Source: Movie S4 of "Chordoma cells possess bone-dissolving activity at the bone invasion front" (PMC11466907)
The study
The authors examine chordoma specimens from patients and JHC7 cells, a line established from a human sacral chordoma that expresses brachyury and has a bubbly, vacuolated appearance. They ask whether these tumour cells share features with osteoclasts, the cells that normally resorb bone, and whether they respond to RANKL, a cytokine that drives osteoclast formation.

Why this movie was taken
It is one of three representative time-lapse recordings of JHC7 cells grown on glass-bottomed dishes; the matching figure row is from a culture with RANKL (the methods give 100 ng/mL). Nuclei were stained once with Hoechst before imaging (cyan); the grey image is transmitted light and shows cell outlines. Single panel, confocal microscope. The methods give 2 frames per hour over 100 h; the part of that period shown here is not stated, and no clock is printed. Scale bar 50 µm.

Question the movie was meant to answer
How do individual cells behave over time in this culture, do they divide, merge or stay separate, and what happens to the number and arrangement of nuclei in each cell?

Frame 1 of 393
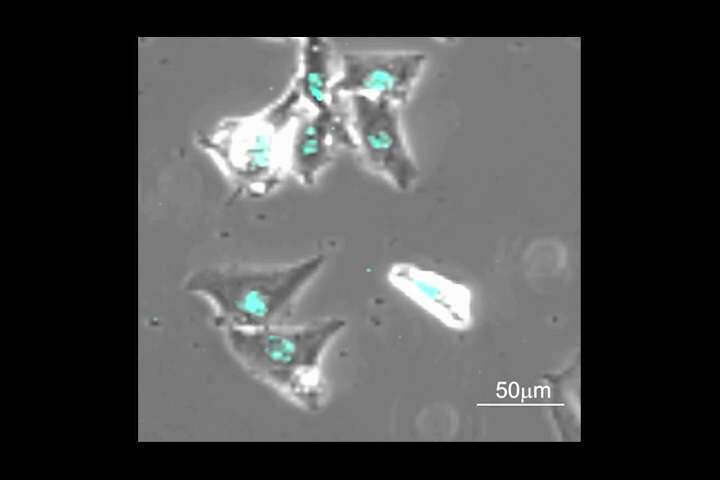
These are JHC7 chordoma cells, adherent tumour cells that grip the glass through actin-based adhesions and pull themselves into angular, pointed shapes. In osteoclast precursors, RANKL binds RANK, activates NF-κB and NFATc1, and drives fusion into multinucleated bone-resorbing cells. The movie asks whether chordoma cells given RANKL do something similar. Extra nuclei could come from fusion, or from nuclear division without completed cytokinesis, and only following cells over time separates these.

At the start the culture is sparse and mostly made of separate cells. About eight carry Hoechst-labelled nuclei: five crowd together with touching borders, two lie side by side, and one sits alone. Most are flat and well spread, with thin dark cytoplasm. The solitary cell and the leftmost cell of the cluster are strongly refractile, so they are thicker and less spread; they may be rounding, poorly attached or stressed, and one frame cannot say which.

Most cells seem to have one nuclear region, but the Hoechst signal is patchy. In one cluster cell it splits into two bodies, which could mean two nuclei, one lobed nucleus or uneven staining. Bright borders still separate the lower pair, so contact there is not evidence of fusion. Because Hoechst was given once, its signal should dilute if cells divide.

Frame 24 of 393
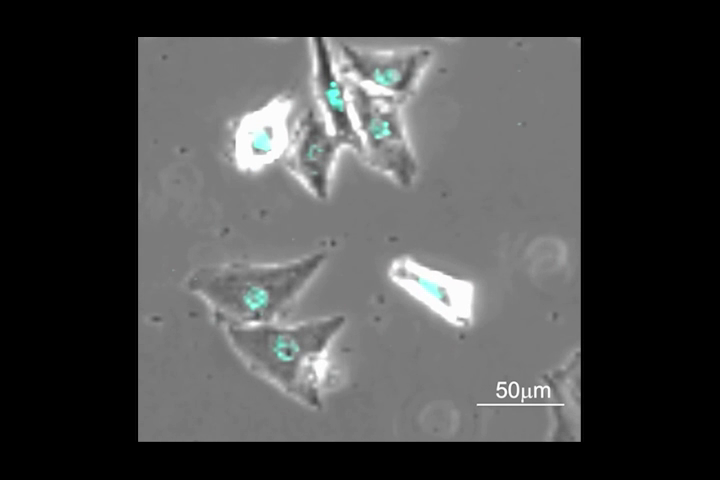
The leftmost cluster cell gives up its spread shape and contracts. It first loses its pointed edge while its surface stays lumpy and refractile, then, late in the interval, pulls in quickly to a compact body and loses the long process that ran up along the cluster. Probably its adhesions released while cortical actomyosin kept pulling. Mitotic entry or early death could look the same, and its single compact Hoechst signal shows neither separating chromosomes nor clear fragments.

Meanwhile the spindle-shaped cell slides its nucleus and body deeper between its neighbours, as a migrating cell does when it carries its nucleus forward. Bright borders persist on both sides, so this looks like squeezing past rather than fusion.

The two Hoechst bodies noted earlier in the neighbouring cluster cell do not persist; its faint signal changes pattern repeatedly, so uneven detection fits better than two nuclei. The lower pair stay separate with one nuclear region each, and no cell has divided.

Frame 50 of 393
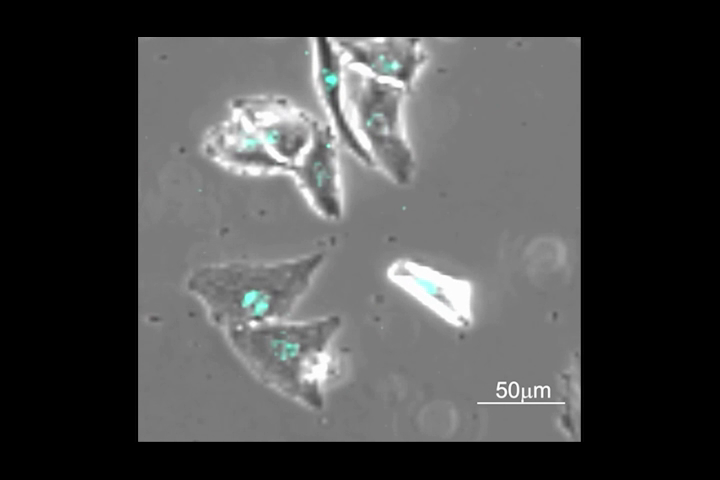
The leftmost cluster cell completes a mitosis, so its earlier contraction was mitotic rounding rather than simple detachment or death. It becomes a smooth sphere, then a furrow pinches it into two refractile lobes, each with its own Hoechst body. Beneath this, the spindle has probably separated the chromosomes while an actomyosin ring constricts the cortex between them. The daughters then quickly flatten and re-adhere, with slower thinning afterwards. Their nuclei end up close together, but a bright border still runs between the cells, so two neighbouring nuclei here mean sister cells, not fusion or a binucleate cell. Whether the last cytoplasmic bridge has been cut cannot be seen.

One daughter presses against the neighbouring cluster cell, with a border still visible. That neighbour separates from the spindle-shaped cell, whose nucleus moves back toward its upper process, supporting migration rather than merging. The lower pair keep one nuclear region each; their border becomes thinner and more beaded, without clear fusion.

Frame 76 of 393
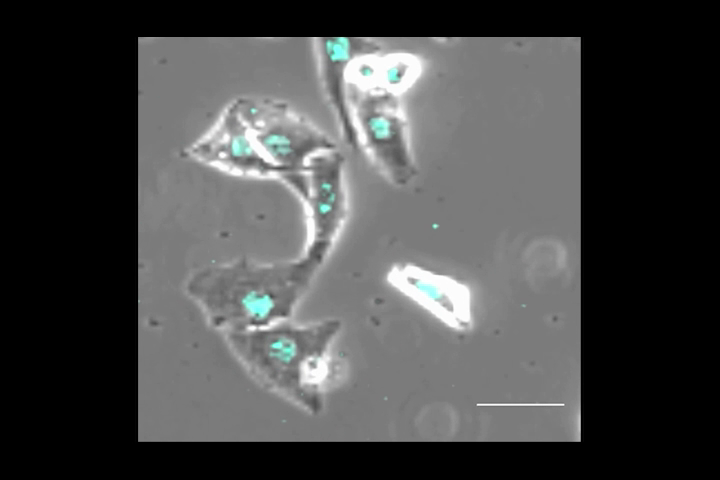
A second cell divides, and the cluster makes a new contact with the lower pair. The uppermost cluster cell stays spread with one nuclear region for most of the interval, then rounds quickly into a refractile sphere and is pinched into two lobes, each with its own Hoechst body. The cells are therefore proliferating, and cytokinesis again accompanies nuclear division, though the final cut cannot be judged.

The cluster cell bordering the first daughters slowly extends its tapered end to the process of the upper cell of the lower pair. They touch mid-interval, and the thin link broadens into a thick bridge while the cluster cell's nucleus shifts toward it. No bright border crosses the bridge, making this the best fusion candidate so far, but thin overlapping or tightly adhering processes could look the same. Each nucleus stays in its own cell body.

The first daughters spread further, still divided by a sharp border. The lower pair's border becomes more continuous again, so its earlier thinning was not the start of fusion.

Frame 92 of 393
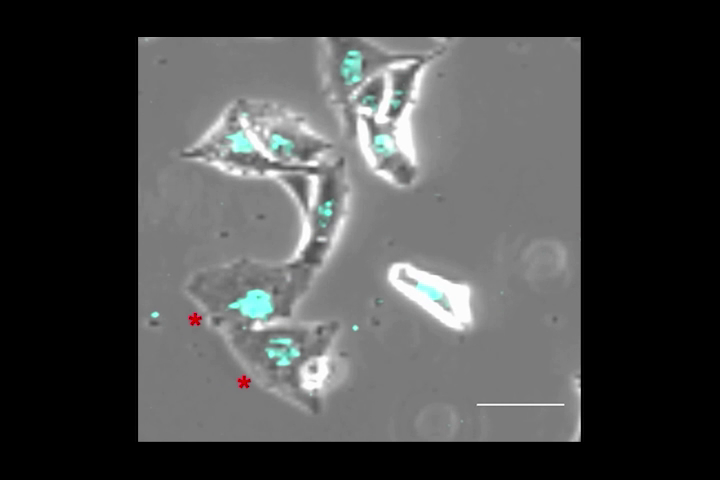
The second division ends in two separate daughters, which drop their mitotic rounding and re-adhere. As integrin adhesions probably re-form and cortical tension falls, the spheres become flat, angular cells within the first half of the interval. Each keeps its own small nucleus, and a bright border runs between them. They wedge between two older neighbours. On one side the spindle-shaped cell pulls in its narrow process and flattens into a broad sheet beside them, its nucleus staying at the upper end of the cluster. On the other side lies the tapered cell, which bordered the mother from the start. The tapered cell then becomes shorter, blunter and more refractile at its sides, so it is thickening; crowding could explain this, as could early rounding.

The bridge between the cluster cell and the lower pair persists, and the cluster cell's nucleus edges toward it without crossing. A short bright line now lies across the process near this nucleus. It could be a partial border or a surface fold, so fusion remains unproven.

The authors' asterisks now mark the lower pair. The border between them again looks shorter and patchier, but it has fluctuated before, and each cell still holds one nuclear region.

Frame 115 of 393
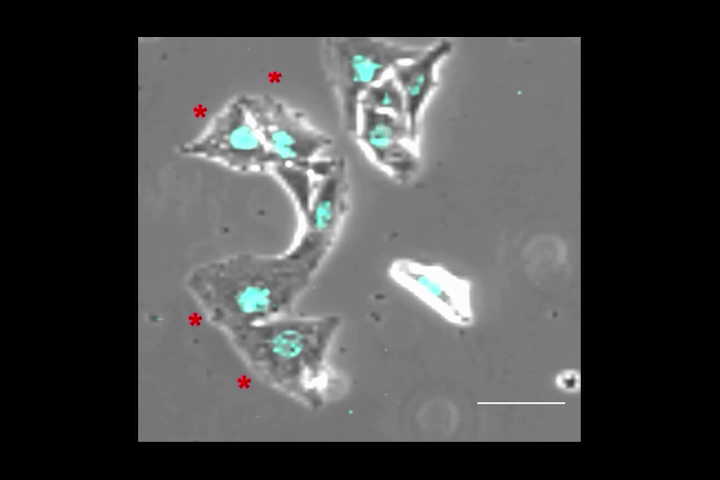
The first daughters begin to lose the sharp boundary between them. The long bright ridge seen at the start holds through most of the interval, then becomes shorter and beaded near the end, while each nucleus stays on its own side. The sisters may be flattening against each other as their junction matures, or their membranes may be starting to merge. The authors now mark this pair too, but the lower pair's border has fluctuated similarly, so this is not yet fusion.

The tapered cell thins and re-spreads as its refractile sides shrink, so its earlier thickening was not the start of mitosis. Beside it, one second-division daughter elongates outward and carries its nucleus away from its sister's, probably by crawling; bright borders still separate them.

In the bridging cell, the short line across the process disappears, favouring a transient fold over a partition. The bridge is uninterrupted, but its nucleus does not cross, so shared cytoplasm remains unproven. The lower pair's border stays partial, with one nuclear region on each side.

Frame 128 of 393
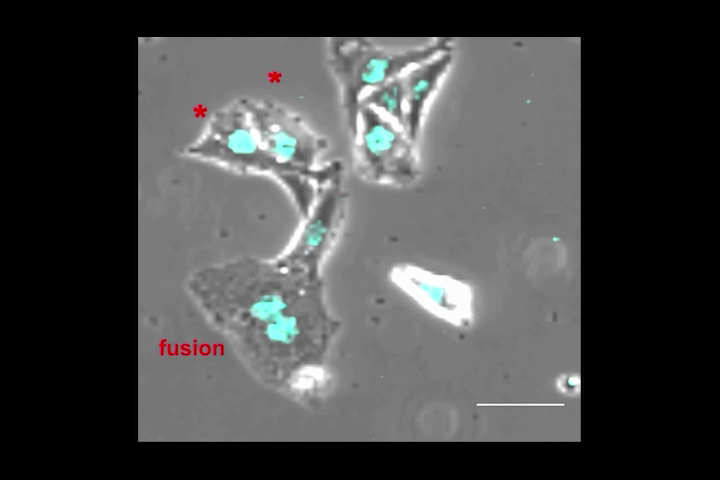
The lower pair merges into one binucleate cell. Their partial border and the notch at its outer end persist through most of the interval, then disappear abruptly. Continuous granular cytoplasm fills the gap while the two nuclei move together until they touch. Probably a membrane opening widened rapidly as the cortex between the cells was cleared, and microtubule motors drew the nuclei together. Neither cell rounded or divided during the recording, so this second nucleus came from cell merging, not a new mitosis. If they were sisters born before filming, however, reopening of an incomplete division remains possible. The border's earlier thinning, which I dismissed, may have reflected an unstable contact preceding this merger.

The bridging cell's nucleus advances toward the binucleate cell but stays within the bridge, so a third cell joining is plausible but unproven. The first daughters' border shortens to beads between their nuclei, which do not clearly converge, unlike those of the merged pair.

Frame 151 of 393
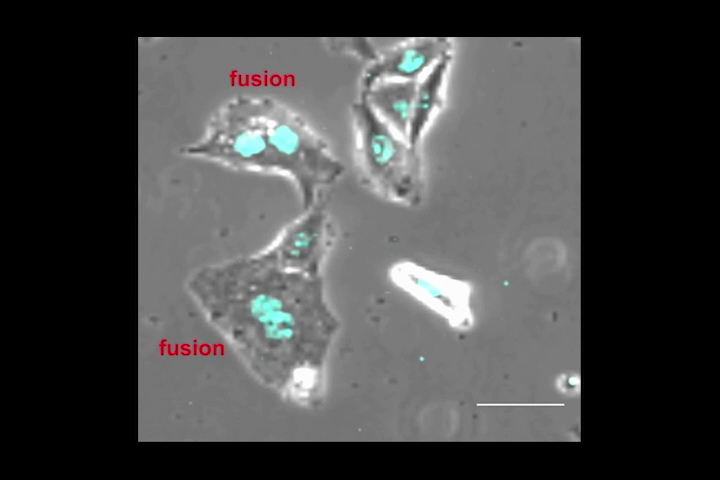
The first daughters rejoin as one binucleate cell. The beaded border between their nuclei persists early on, then abruptly loses its continuity. The nuclei draw together and stay side by side, with a few refractile granules remaining above them. Because these sisters arose from the division seen earlier, this "fusion" could be late reopening of a cytoplasmic bridge that was never cut, with regression of the cleavage boundary. True re-fusion after complete abscission would look the same. Either way, the second nucleus traces to that mitosis, and the cell has not gained an unrelated partner.

The earlier binucleate cell remains intact with its nuclei touching, supporting a stable merger. The bridging cell withdraws its upper process late in the interval and shortens into a wedge against it, probably as adhesions release. A bright border now appears between them, weakening the earlier suggestion of a third cell joining. The second-division daughters remain separated by bright borders, so sister cells do not all rejoin on this timescale.

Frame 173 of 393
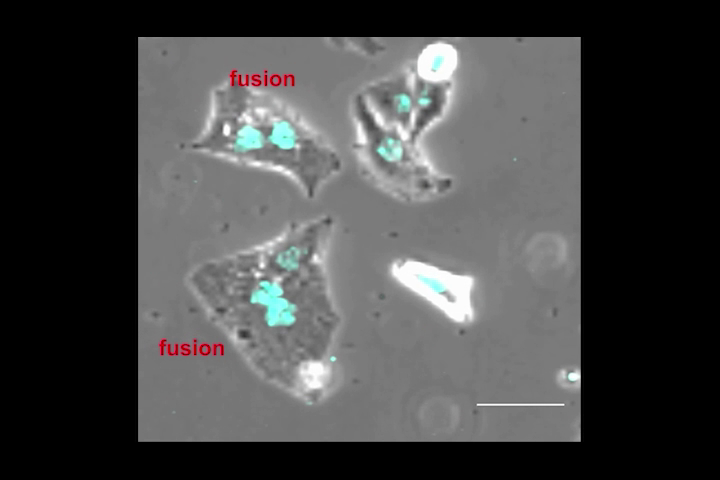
The bridging cell flattens against the lower binucleate cell, and the boundary between them becomes hard to see. The bright border breaks into fainter segments but can still be traced until late, and by the end only scattered refractile granules remain. Its nucleus lies nearer the touching pair, though a clear space still separates them, and granular cytoplasm looks continuous around all three. A third cell may be joining. When the lower pair merged, however, their border vanished in one step and their nuclei came together at once; neither happens here, so thin overlap or tight contact fits as well. Meanwhile, its tether to the upper binucleate cell thins and snaps, so contact alone does not commit cells to merge.

In the other cluster, the upper cell, which was the spindle-shaped cell at the start, rounds rapidly and stays spherical, its Hoechst signal a compact bar. This resembles mitosis with aligned chromosomes, but no furrow has appeared. The second-division daughters remain separated by a border, while the tapered cell beneath them extends a new protrusion outward.

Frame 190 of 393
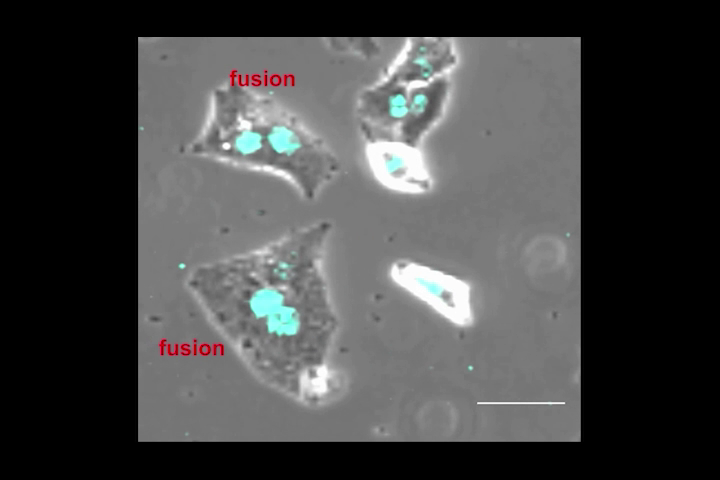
The uppermost cell leaves mitosis with two nuclei but no lasting boundary between them. Early in the interval its sphere splits into unequal refractile lobes, each with Hoechst signal, and it then re-spreads quickly. Two Hoechst bodies now lie close together inside one outline, whereas the earlier pairs of daughters showed a bright ridge between them as soon as they flattened. Its chromosomes have therefore probably been separated, but the furrow may have regressed and left one binucleate cell. The cell reaches the edge of the field and its Hoechst signal is faint, so a hidden boundary is not excluded.

Below it, the border between the second-division daughters becomes hard to see. It shortens from its upper end, their nuclei converge until they nearly touch, and by the end only a faint trace remains below them. They may be rejoining, as the first sister pair did, or their boundary may simply have flattened; the remaining trace leaves this open.

The tapered cell stays spread until very late, then contracts abruptly into a refractile lens. Mitotic entry is likely, but retraction remains possible. The lower merged cell stays intact, its third nucleus faint and apart from the touching pair, so it gives no further sign of sharing their cytoplasm.

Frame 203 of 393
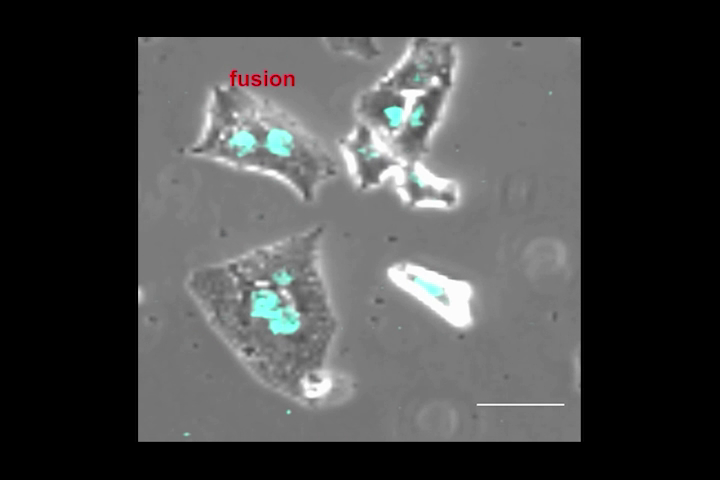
The tapered cell divides, confirming that its abrupt contraction was mitotic rounding. It becomes a tight sphere, then quickly gives two refractile lobes, each with a small Hoechst body. The daughters flatten more slowly into angular cells beside their neighbours as adhesions probably re-form. Bright edges still separate their bodies, though a remaining cytoplasmic bridge cannot be excluded.

Just above them, a bright ridge again stands between the nuclei of the second-division daughters, so their boundary had flattened rather than opened. Late in the interval, the border between this pair and the uppermost cell shortens to a bar, but similar borders have recovered before, so this is not yet fusion.

Both merged cells on the other side stay intact. In the lower one, the third nucleus lies near the touching pair without joining it, and short refractile streaks appear around them, possibly vacuoles, membrane folds or remnants of a boundary. The solitary cell remains thick and refractile without dividing.

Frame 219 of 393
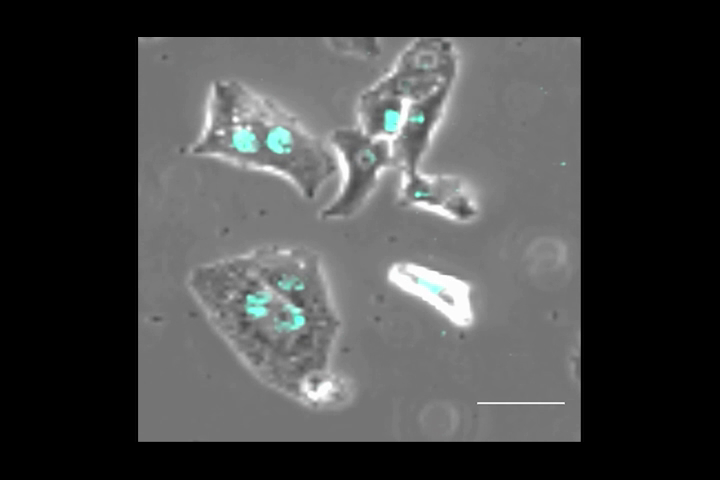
The newest daughters, from the tapered cell, finish re-spreading and crawl apart. Each loses its refractile, rounded look and flattens. One steadily extends a dark, curved process into open space, probably driven by actin at its tip, while the other stretches outward. A clear gap now opens between their bodies, so these sisters have not rejoined so far. The outer one keeps a thin dark link to the second-division daughter above it, which could be contact, overlap or a bridge.

The lower merged cell quickly retracts its pointed upper corner, probably by releasing adhesions, leaving a broad edge. A fine oblique line then persists between the third nucleus and the other two. It may be a membrane fold or a remaining boundary, which keeps fusion of that third cell in doubt. The pair look less tightly joined at the end, but their Hoechst signal is patchy and flickers, so separation is unproven.

The second-division daughters keep their ridge; their bar-like border with the uppermost cell fades but has fluctuated. The upper binucleate cell stays stable.

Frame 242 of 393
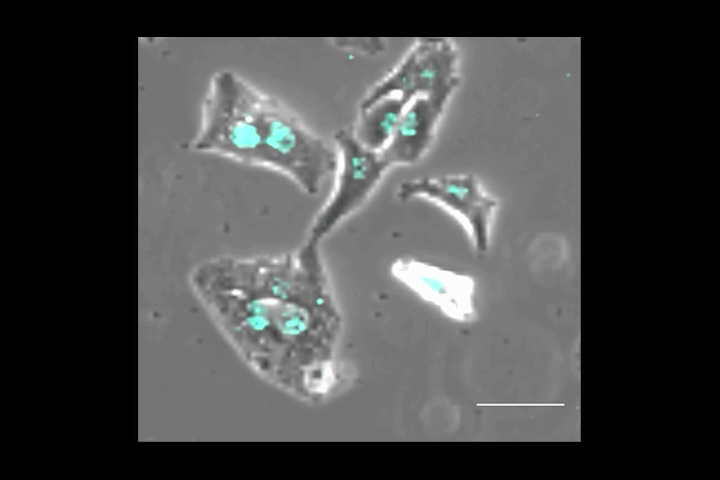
The inner of the newest daughters reaches the lower merged cell and makes a new contact. Its leading process lengthens slowly through most of the interval, probably by actin-driven protrusion, then crosses the remaining gap quickly. The merged cell forms a peak where they meet, and the thin link thickens into a dark neck without an obvious border. The daughter's nucleus stays in its own body, so adhesion or overlap fits as well as early fusion, especially since an earlier tether snapped.

Its outer sister loses its link to the second-division daughter early, so that link was not a lasting connection. It then spreads into a crescent with a new pointed process, apparently migrating alone.

The ridge between the second-division daughters and uppermost cell returns strongly, so its fading was not fusion. In the lower merged cell, the oblique line becomes a shorter bright arc and the original nuclei now sit visibly apart, showing that their close pairing was not permanent. The upper binucleate cell remains stable.

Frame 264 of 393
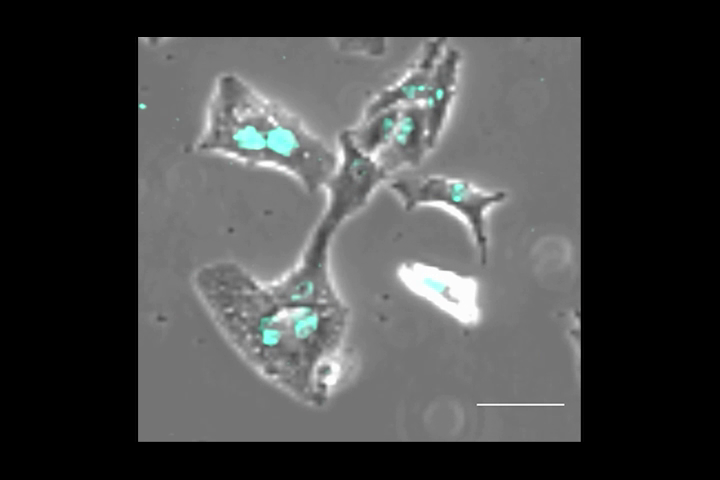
The link between the inner newest daughter and the lower merged cell matures into a broad, continuous bridge. It thickens gradually, then late in the interval the merged cell's shoulder draws in quickly, so its body tapers smoothly into the neck. Actomyosin tension carried across a strong junction could do this, as could shared cytoplasm. No border crosses the neck, but the daughter's nucleus stays at the far end, so fusion remains unproven.

The third nucleus shifts to the base of this neck, and a fine dark line now lies between it and the original pair. That renews doubt about whether the third cell ever fully merged; a membrane fold could look the same.

The uppermost cell shows two faint Hoechst bodies side by side with no border between them. This fits a binucleate cell left by its own mitosis rather than by joining a neighbour, though a thin boundary could escape notice.

The outer sister slowly extends its process back to the edge of the inner daughter's group, almost touching it. The ridge between the second-division daughters holds until late, then fades abruptly while their nuclei stay close. It has recovered before, so this is only a candidate merger. The upper binucleate cell stays intact, its nuclei touching again.

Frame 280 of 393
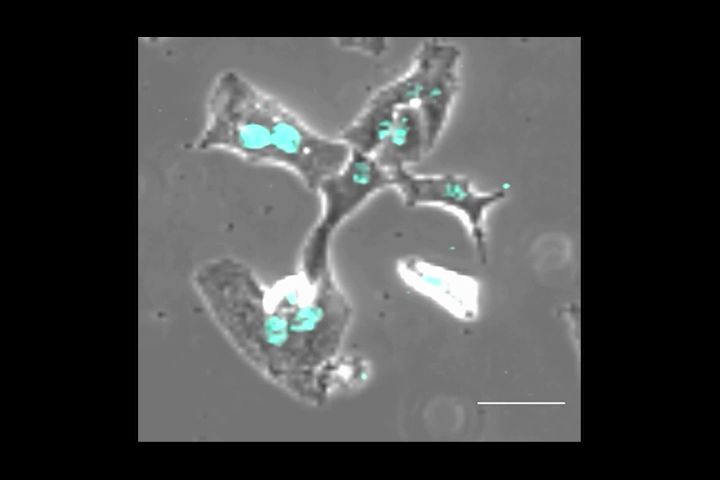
The third cell in the lower merged group abruptly rounds up on its own, which argues that it never fully fused. Its outer edge first becomes brighter beside the base of the neck. Late in the interval it contracts quickly into a strongly refractile crescent around its own Hoechst signal, while the cytoplasm holding the original pair of nuclei stays flat and spread. Probably this cell kept its own membrane and cortex and lay against or over the binucleate cell all along. Earlier roundings here led to division, so mitotic entry is likely, but retraction or death remains possible without visible aligned or separating chromosomes. In cell-fusion experiments, nuclei sharing cytoplasm tend to enter mitosis together; the original pair show no clear matching change.

The neck persists, with the inner daughter's nucleus still at its far end. The outer sister's process now joins the inner daughter as a dark link, probably renewed contact rather than proven fusion. The upper binucleate cell stays intact.

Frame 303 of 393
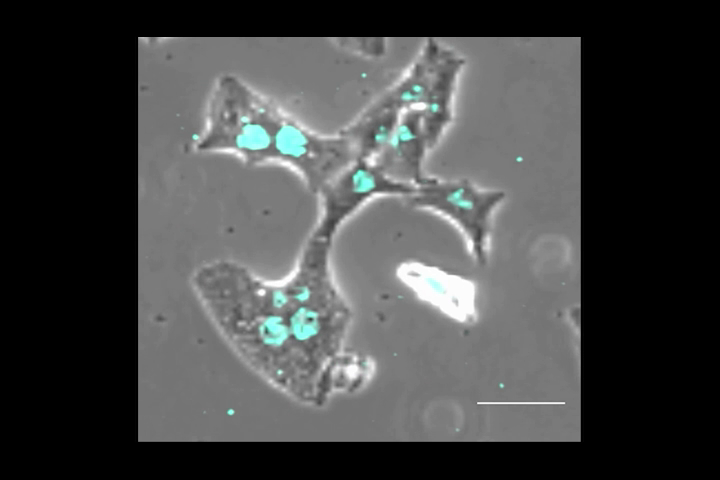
The third cell in the lower group goes through mitosis, so its contraction was mitotic rounding. It closes into a refractile sphere around its own Hoechst signal, holds that shape for most of the interval, longer than the first daughters' mother or the tapered cell did, then is pinched into two lobes and flattens very quickly. Two small Hoechst bodies are left above the original pair, as expected for newly separated daughter nuclei. The original nuclei stay in flat cytoplasm with no sign of mitosis, supporting a separate cell. Yet no clear border appears around or between the new nuclei, whereas earlier daughters showed a bright ridge as soon as they flattened, so the group looks like one cell with four nuclei. The furrow may have regressed, the daughters may have merged afterwards, or they may lie thinly spread against or over the binucleate cell.

Granular cytoplasm now reaches up into the neck, where a short bright line crosses it. This may be the junction with the inner newest daughter, whose nucleus stays at the far end, which weakens the case for fusion there. That daughter's border with the upper binucleate cell fades late, but such borders have recovered before.

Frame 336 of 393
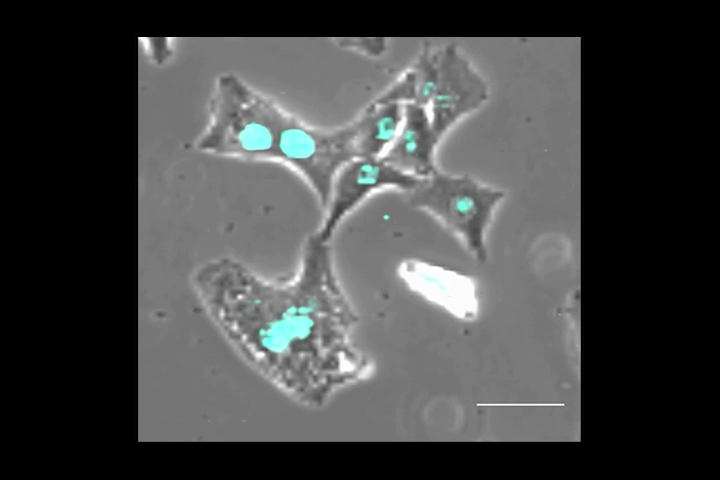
Cells that looked joined separate again, showing that many of these contacts are close adhesions rather than fusion. The inner newest daughter regains a continuous bright border with the upper binucleate cell, and its end of the neck narrows steadily to a thin tip that meets the lower cell's broader, granular process at a visible step. That fits two membranes held together, probably by adhesion under tension, and argues against shared cytoplasm there. The ridge between the second-division daughters also returns strongly, so its earlier fading was not a merger, and the uppermost cell, now extending a broad sheet outward, keeps its own border.

In the lower group, the original nuclei draw together into one irregular Hoechst mass, while the two small daughter nuclei become fainter and no border reappears around them. The cytoplasm turns coarser and more refractile, mostly late. Nuclear clustering, vacuolation or early mitosis could explain this; there is no rounding yet. The upper binucleate cell stays stable.

